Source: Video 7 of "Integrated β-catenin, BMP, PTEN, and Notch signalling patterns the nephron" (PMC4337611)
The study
The authors culture whole embryonic mouse kidneys (dissected at E12.5) on membranes, and use reporter mice, inhibitors and mutants to ask how segments of the developing nephron are specified, with a focus on β-catenin signalling.

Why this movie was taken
Lgr5 is a β-catenin target known to be expressed in distal nephron cells, and is also an R-spondin receptor that can mediate β-catenin signalling. The Lgr5 EGFP-IRES-CreERT2 knock-in was bred to homozygosity to test whether Lgr5 itself has a function here. Top row: heterozygous kidney (Lgr5 +/EGFP). Bottom row: homozygous kidney (Lgr5 EGFP/EGFP). Left: brightfield with EGFP in green; right: apparently the EGFP channel alone in grey. EGFP reports Lgr5 expression. Control medium, no inhibitor. Live imaging with a 4x objective; printed clock 0 to 8620 min (about 6 days), calculated from the clock and image count. Scale bar 250 µm.

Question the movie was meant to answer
How do kidney development and the Lgr5-EGFP signal compare between the two genotypes over the culture period?

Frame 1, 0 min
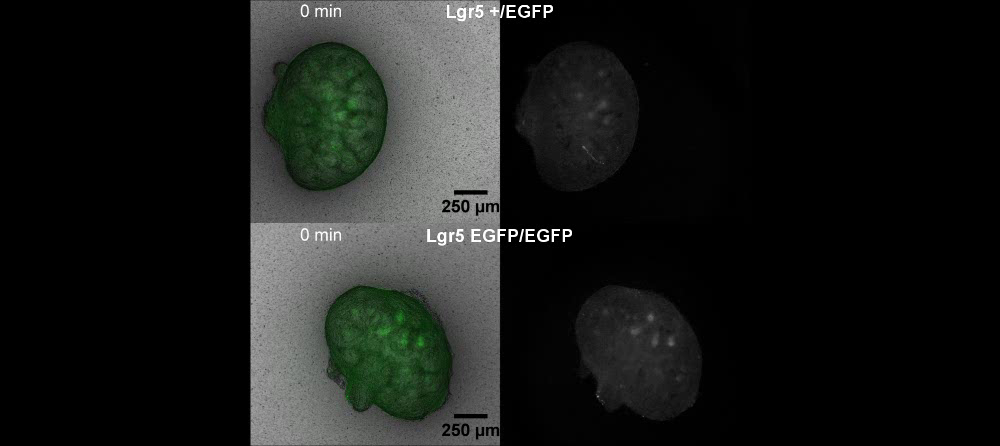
Each explant is an embryonic kidney about 1 mm long, in which two tissues build on each other. The ureteric bud branches into the future collecting ducts, and the nephron progenitors capping its tips keep it branching through GDNF. Wnt9b from the bud induces some progenitors to aggregate and epithelialise into renal vesicles, which become comma- and S-shaped bodies patterned from distal tubule, next to the duct, to proximal tubule and glomerulus. Lgr5 turns on in the distal part, where β-catenin activity is known to be high. Its protein binds R-spondins and can amplify Wnt signalling, so it could feed back on the pathway that induces it. The knock-in disrupts Lgr5 while reporting its promoter: the heterozygote keeps one working copy, the homozygote none.

Both kidneys have already begun branching and nephron formation, since rounded lobules, probably tips with their caps, fill the tissue, and a stalk, probably the ureter, projects from one side. A few small EGFP patches lie inside the rim in each, probably the first nephrons to switch on Lgr5; the faint overall haze is likely autofluorescence. Patches are somewhat brighter in the homozygote, as two EGFP copies would predict, so brightness alone cannot show stronger β-catenin signalling. Lgr5 is evidently not needed to start its own promoter.

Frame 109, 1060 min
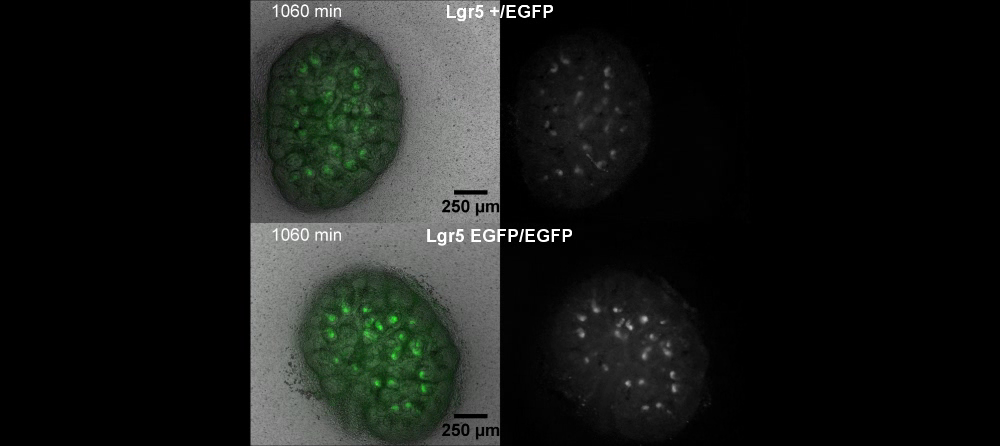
Both kidneys are producing nephrons in quick succession, and each new one switches on Lgr5 in only part of its epithelium. The handful of EGFP patches has become roughly twenty or more compact foci per explant, added gradually from the first hours, while many early ones persist. Several foci are caps or crescents on one side of a rounded body, as expected if β-catenin activity is already polarised toward the future distal end in vesicles or comma-shaped bodies. The outer rim, which should hold progenitors and bud tips, stays dark. Progenitors are not expected to express Lgr5, but sections of embryonic kidney do show Lgr5 mRNA in ureteric tips (PMC7228766), so the reporter probably misses weak expression at this magnification.

The explants lengthen from about 1.1 to 1.3 mm and the stalk merges into the outline. Growth and branching probably contribute, but so does flattening on the membrane, which also thins the hazy background and sharpens the foci.

The homozygote keeps pace in number and pattern, so Lgr5 protein appears dispensable for starting nephrons and confining its own promoter's activity. Its brighter signal still fits two EGFP copies.

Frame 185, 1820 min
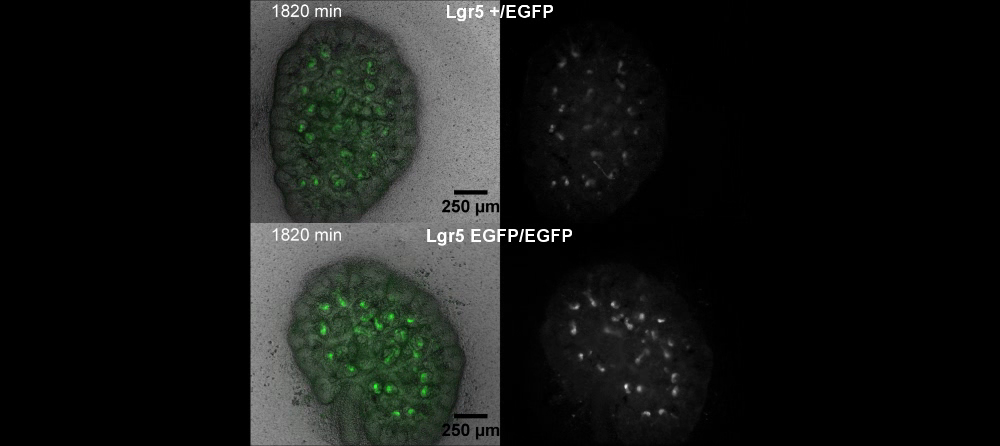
Both kidneys now seem to be elaborating nephrons they already have more than adding new ones. The count of EGFP foci changes little, and most can be followed throughout as the growing tissue carries them apart. Many compact caps become curved or elongated strips within larger, folded bodies, probably vesicles and comma shapes bending into S-shaped bodies. EGFP stays in a limited part of each, so elongation has not spread Lgr5 expression along the whole nephron. Some foci deeper in the explant are bar-like and dimmer, perhaps older distal segments lengthening and lowering Lgr5, though depth could also weaken them.

Branching probably continues at the rim, where rounded lobules separated by clefts push outward and stay EGFP-dark. The heterozygote reaches about 1.1 mm across and grows beyond the panel. In the homozygote, the stalk is distinguishable again, between lobes.

The homozygote shows the same reshaping and confinement, extending the case that Lgr5 is dispensable to these later steps.

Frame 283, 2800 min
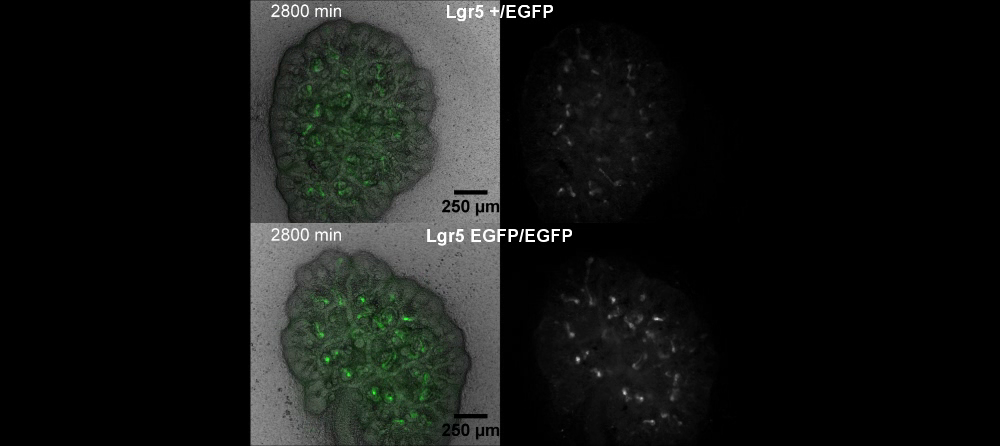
Nephrons in both kidneys are lengthening their distal segments while the ureteric tree keeps growing outward. Many Lgr5-EGFP caps have gradually thinned into bars, hooks and curved strips beside coiled or ring-shaped bodies, consistent with S-shaped bodies becoming tubules. Near one end of each explant, an EGFP strand has stretched from a focus toward the rim, and its outer end has become a small bulb. It may be a distal segment drawn out because its junction with the duct moves away with the advancing tip, or a link to a younger nephron forming at the rim; the junction itself is not resolved.

Pale branching ducts now stand out between nephrons, and the rim becomes more scalloped as its fastest lobes advance by about 100 µm. Apart from the bulbs, the widening rim gains almost no foci, so Lgr5-positive nephrons are lagging behind branching there.

Most established foci dim in both kidneys, by roughly a fifth in the heterozygote and two fifths in the homozygote. Maturing cells may be lowering Lgr5, but thinning tissue or bleaching could contribute. The homozygote still matches in elongation and branching, so Lgr5 loss causes no evident defect here.

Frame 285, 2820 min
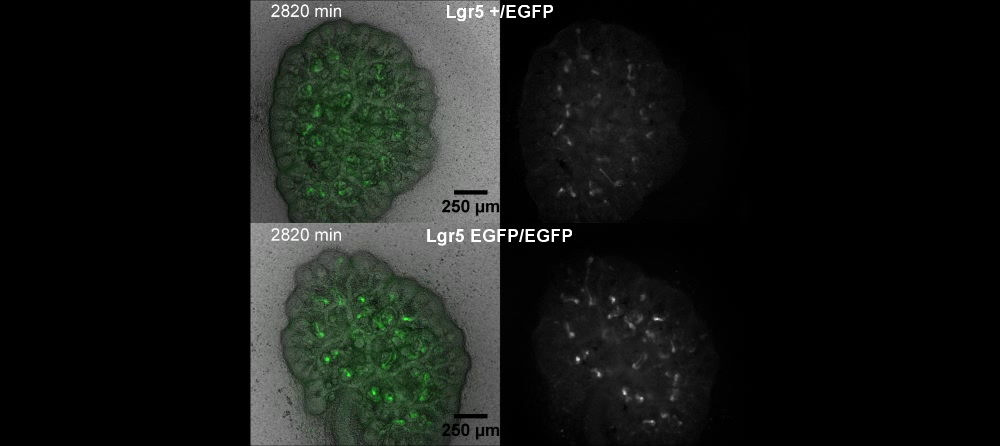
Neither kidney's nephrons have visibly changed in these 20 minutes: the same Lgr5-EGFP bars, hooks and strands keep their shape and place, and the ureteric branches and scalloped rim match the previous image. Tubule lengthening and branching here have taken many hours to show, so this stillness does not mean that development has paused.

What does change is a faint haze that rises throughout both explants, adding a similar small amount to the foci, the tissue between them and the Lgr5-negative rim. A promoter switching on would brighten particular cells, and newly made EGFP would need longer to be translated and mature, so this is not Lgr5 expression. Similar jumps of haze have come and gone between successive images many times since about 1600 min, which points to varying background in the recording rather than a lasting change in the tissue.

The nephron pattern therefore still matches between genotypes, and Lgr5-EGFP changes should be judged over many images rather than between two neighbours.

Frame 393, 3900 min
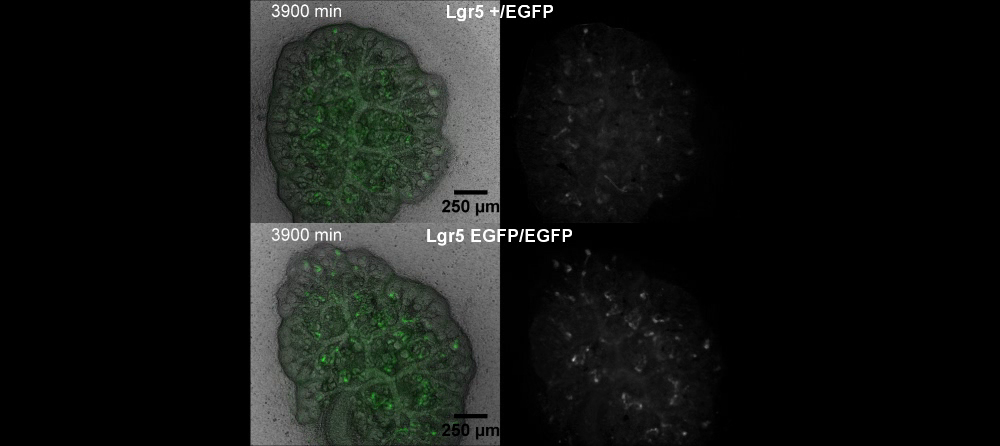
Both kidneys are now starting a new round of nephrons at the periphery while the older, inner ones continue as tubules. In the homozygote, compact Lgr5-EGFP foci appear in previously dark rim lobes, faint at first and mostly distinct by about 3360 min, then persist and brighten. The heterozygote shows weaker spots in pale rounded bodies at its rim, probably renal vesicles, which first rise above background at about 3200–3600 min. The lag behind branching noted earlier is therefore closing: progenitors at the newer tips are probably being induced in turn. Branching has not stopped to allow this, since the fastest lobes in both explants still advance by about 100 µm.

Inside, many bright caps and bars become thinner, broken or looped lines around coiled bodies, while pale ducts stand out more clearly. The foci present at 1820 min now have roughly half their EGFP in both kidneys, so distal segments are probably lengthening, folding and lowering Lgr5. The strands near one end of each explant fade, especially in the heterozygote, while their rimward ends stay bright or brighten, so those ends are probably newer nephrons, although retained distal signal is possible.

Homozygous nephrons again renew and remodel comparably; rim foci look brighter there, as gene dosage predicts.

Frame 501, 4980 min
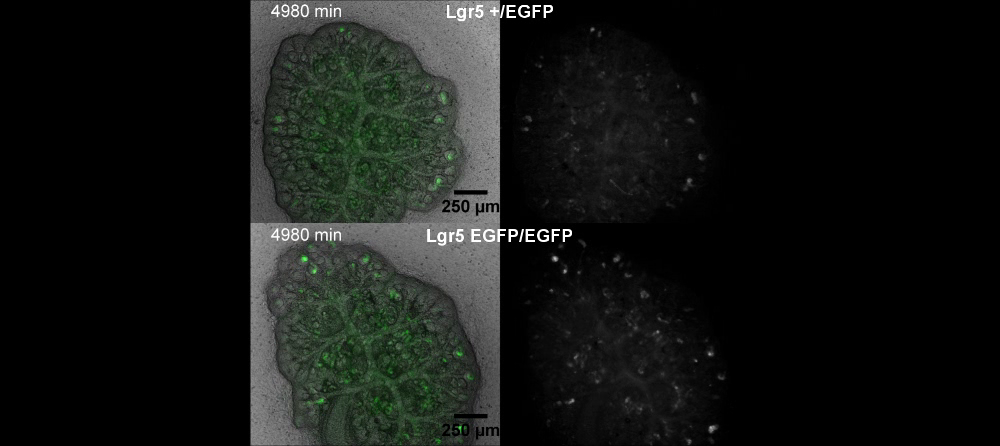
Nephrons of the peripheral round are now strengthening Lgr5 expression in both kidneys, while older inner ones continue to lose it. In the heterozygote, EGFP in the pale rounded bodies at the rim rises two- to fourfold over this interval, and by 4440 min several carry distinct caps or crescents that persist. This supports the earlier reading of them as new renal vesicles, and the signal on one side suggests that late nephrons polarise distally like the first. Homozygous rim foci brighten too, by very different amounts, so neighbouring nephrons are probably at different stages.

Inner bars and loops shrink to fainter fragments, and the first-round foci lose about another third of their EGFP. At the outer end of the heterozygote's former strand, the compact focus brightens and a second joins it, as expected of new nephrons rather than a remnant. Because rim foci brighten in the same frames, bleaching or illumination alone cannot explain the inner loss; maturing distal cells are probably lowering Lgr5, though thicker overlying tissue could contribute.

Some rim lobes still advance by up to roughly 100 µm as radial ducts extend, so branching has not stopped. Without Lgr5, homozygous nephrons follow the same sequence; the heterozygote's later-looking rim signal may partly reflect its single EGFP copy.

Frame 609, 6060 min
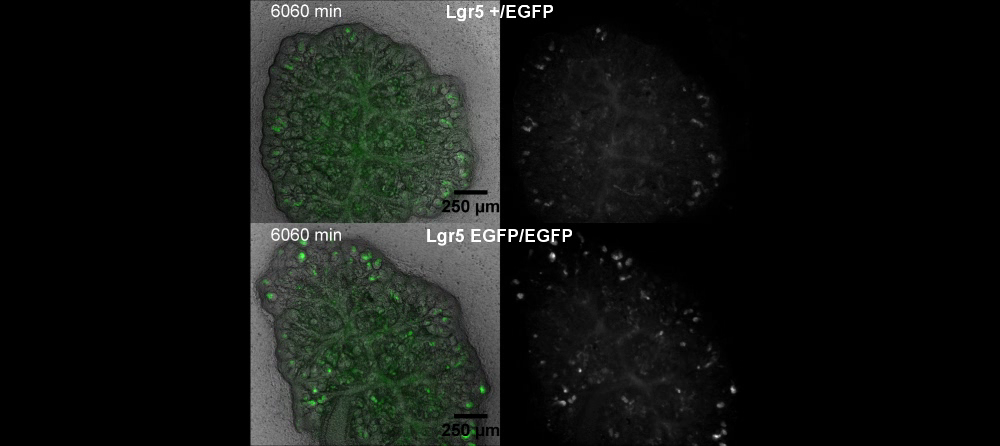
The late nephrons are now repeating the course of the first: in both kidneys, Lgr5-expressing segments in peripheral bodies grow and bend while more of these bodies switch on the promoter. In the heterozygote, single EGFP caps at the rim gradually become paired crescents, hooks and short strips, probably as vesicles fold into S-shaped bodies. New foci also appear along previously dark stretches, including the lobes on the opposite flank. The homozygote adds foci too, clearly in its side lobe by about 5520 min, and clusters fill in along the rim.

The first-round inner tubules continue to lose EGFP, many leaving only faint specks. In the heterozygote the brightest Lgr5 signal is therefore now at the periphery, whereas the homozygote also keeps or gains bright compact foci well inside the rim, including beside the stalk. The weak glow along the central ducts is probably autofluorescence or thick tissue rather than Lgr5.

The fastest rim lobes advance a further 50–70 µm, so tips are still supplying niches for nephrons. Many homozygous foci look more compact, but brighter signal or different staging could explain this; earlier homozygous nephrons elongated normally, so it is not evidence of a defect.

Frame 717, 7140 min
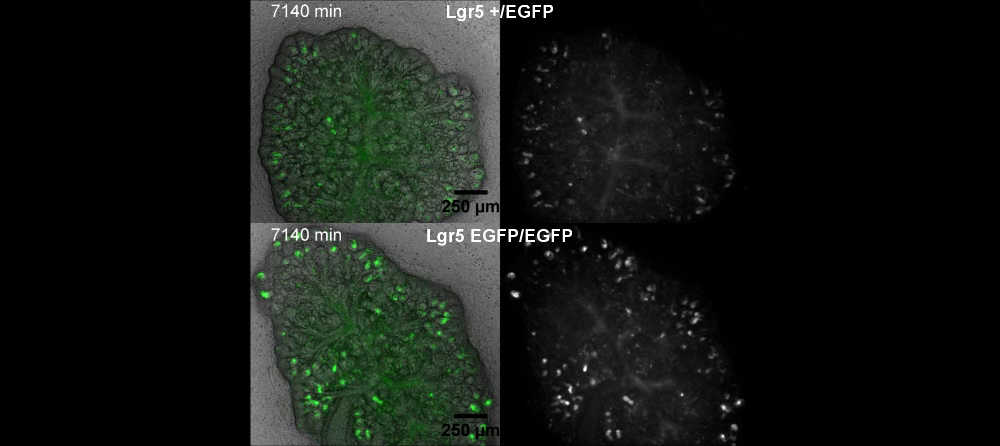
Both kidneys are still starting Lgr5-positive nephrons although outward growth is now confined mainly to one heterozygous flank, which advances by 60–80 µm while most of the rim holds its position; the homozygote's side lobe meets the panel edge and cannot be followed further. In the heterozygote, many rim hooks and paired crescents dim and give way to shorter strips and caps, while faint foci appear beside them, so older distal segments are probably lowering Lgr5 as younger nephrons switch it on. Homozygous rim foci that brightened earlier also decline.

Lgr5 also returns deep in the tissue. A pair of heterozygous foci emerges far from the rim from about 6350 min and brightens, on the edge of an old coil with faint EGFP, and homozygous foci multiply along the flank and around the stalk. These may be late nephrons at tips facing up or down within the flattened explant, but the position of the heterozygous pair means reactivation in older tubules is also possible.

The homozygote's foci are brighter, but their number is similar to the heterozygote's once the roughly twofold brightness is allowed for, as doubled EGFP dosage predicts. Heterozygous foci are now compact too, further weakening that feature as a sign of Lgr5 loss.

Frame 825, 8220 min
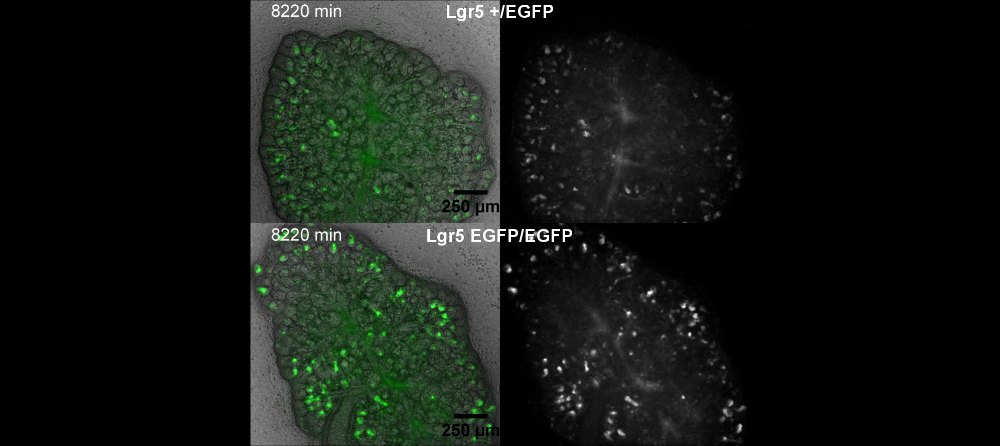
Both kidneys are still renewing their Lgr5-positive nephrons, now increasingly in the interior, while their outlines barely grow apart from one heterozygous flank that advances roughly 60 µm. The deep heterozygous pair persists and gradually broadens into cap- and crescent-like signals; one of the two peaks near 7750 min and then starts to dim. Beside a coiled body near the central duct, a focus that was already faint at the start brightens about fourfold, a second joins it from about 7220 min, and both become short crescents. A rise, bend and fall over a day or so resembles the sequence seen at the rim and suggests late nephrons, but their overlap with older coils means reactivated tubules are not excluded. Many neighbouring rounded bodies stay EGFP-negative; these are probably proximal tubule, glomerular or older nephron profiles.

In the homozygote, foci also appear or brighten along the central ducts, and the flank and stalk clusters persist. Some of its compact rim foci thin into strips and loops, so late distal segments still remodel without Lgr5. That further weakens compactness as a defect; the stronger signal remains explicable by two EGFP copies.

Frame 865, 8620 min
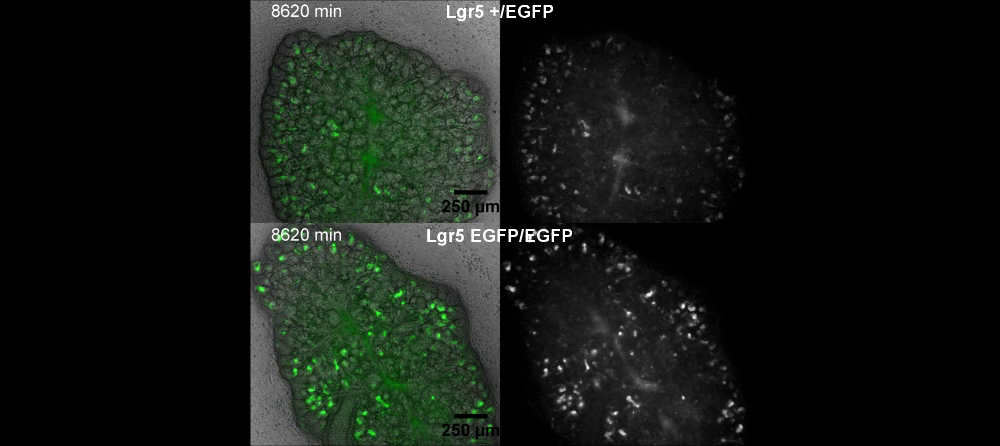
In the final 400 minutes, both kidneys mostly hold the nephron population they have, with slow remodelling and almost no outward growth. In the heterozygote, the two deep Lgr5-EGFP signals now differ: one dims by more than a third and bends into an open crescent, while the other stays bright. Beside the nearby coiled body, the younger of the two foci continues to brighten and opens into a crescent. Deep distal segments are thus at different stages, some probably folding and lowering Lgr5 while others still build it up.

In the homozygote, the rim, flank and stalk clusters stay in place. The outermost lobe's signal becomes more ring-like, while a neighbouring faint focus becomes slightly clearer, so nephrons there remain at different stages.

Over six days, kidneys without Lgr5 branched, started repeated rounds of nephrons and confined the promoter's activity much as heterozygotes did. Lgr5 therefore appears dispensable for these steps. Related receptors such as Lgr4 could cover for it, but kidneys lacking Lgr4, Lgr5 and Lgr6 together still form early nephrons (PMC7228766), so these steps may depend little on this receptor family. The brighter homozygous signal still fits doubled EGFP dosage; one explant per genotype cannot exclude subtle defects.

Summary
In these explants, the branching ureteric bud induces nephron progenitors around its tips, and each new nephron turns on Lgr5 in only part of its epithelium, the future distal segment. Both kidneys begin at 0 min with a few Lgr5-EGFP patches and have about twenty or more compact caps by 1060 min. From 1820 to 2800 min these caps lengthen into hooks and strips and begin to dim, while the branching rim widens but gains few new foci. A second round becomes detectable at the rim between about 2600 and 3600 min and is clear in both by 4440 min; by 3900 min first-round foci have lost about half their EGFP. Rim caps then bend into paired crescents by 6060 min, repeating the first sequence, and later decline. By 7140 min outward growth has nearly stopped except on one heterozygous flank, while foci also emerge deep in the tissue. At 8620 min both kidneys still hold many Lgr5-positive nephrons. Lgr5 expression is therefore transient and local, probably marking young distal cells with high β-catenin activity.

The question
The homozygous kidney develops much like the heterozygote. Both branch, confine Lgr5-EGFP to part of each nephron (1060 min), elongate these segments (2800 min), start a peripheral round (3900–6060 min) and retain many foci at 8620 min. Homozygous foci are about twice as bright, as two EGFP copies predict. Their number is similar once that is allowed for (roughly 70–76 per explant at 7140 min, about 90 at 8220 min). Some homozygous rim foci become visible earlier, but the times at which traced foci reach half their peak overlap (about 3500–4550 min against 4050–4400 min). Another heterozygous control in the study (Video 6) shows its first foci only near 2000 min, so staging also differs between explants. The movie answers partly: it shows that Lgr5 is not required for gross development or its own promoter's pattern, but one cropped explant per genotype, without segment markers, cannot exclude subtle defects. Compensation by Lgr4 is possible, yet kidneys lacking Lgr4, Lgr5 and Lgr6 still form early nephrons (PMC7228766).

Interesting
1. New Lgr5-positive nephrons lag behind branching at 1820–2800 min, then appear along the rim while its fastest lobes still advance about 100 µm per 18 hours. Progenitors may need time to recover from dissection or reach inductive competence. The lag is fairly clear, its cause uncertain. Imaging Six2 and Wnt4 reporters with a duct marker would test this.

2. Lgr5-EGFP rises and falls in each nephron in turn. First-round foci decline steadily from about 1900 min, and traced rim foci rise for roughly a day and a half, peak near 5000–5700 min and then fall while other foci are rising. That timing argues against bleaching alone, so Lgr5 probably shuts off with maturation; EGFP persistence would make the true shut-off earlier, and thickening tissue may hide some signal. Lgr5 RNA staining, or CreERT2 lineage tracing with a tamoxifen pulse, would show whether labelled cells survive as Lgr5-negative distal tubule.

3. Foci emerge far from the rim after about 6350 min and broaden into crescents by 8220 min. In the heterozygote they arise over older coils with faint EGFP, so they may be late nephrons at hidden tips or reactivated tubules. Their appearance is clear, their origin uncertain. Confocal imaging with Six2 and duct markers, plus tracing of early Lgr5-positive cells, would distinguish these.

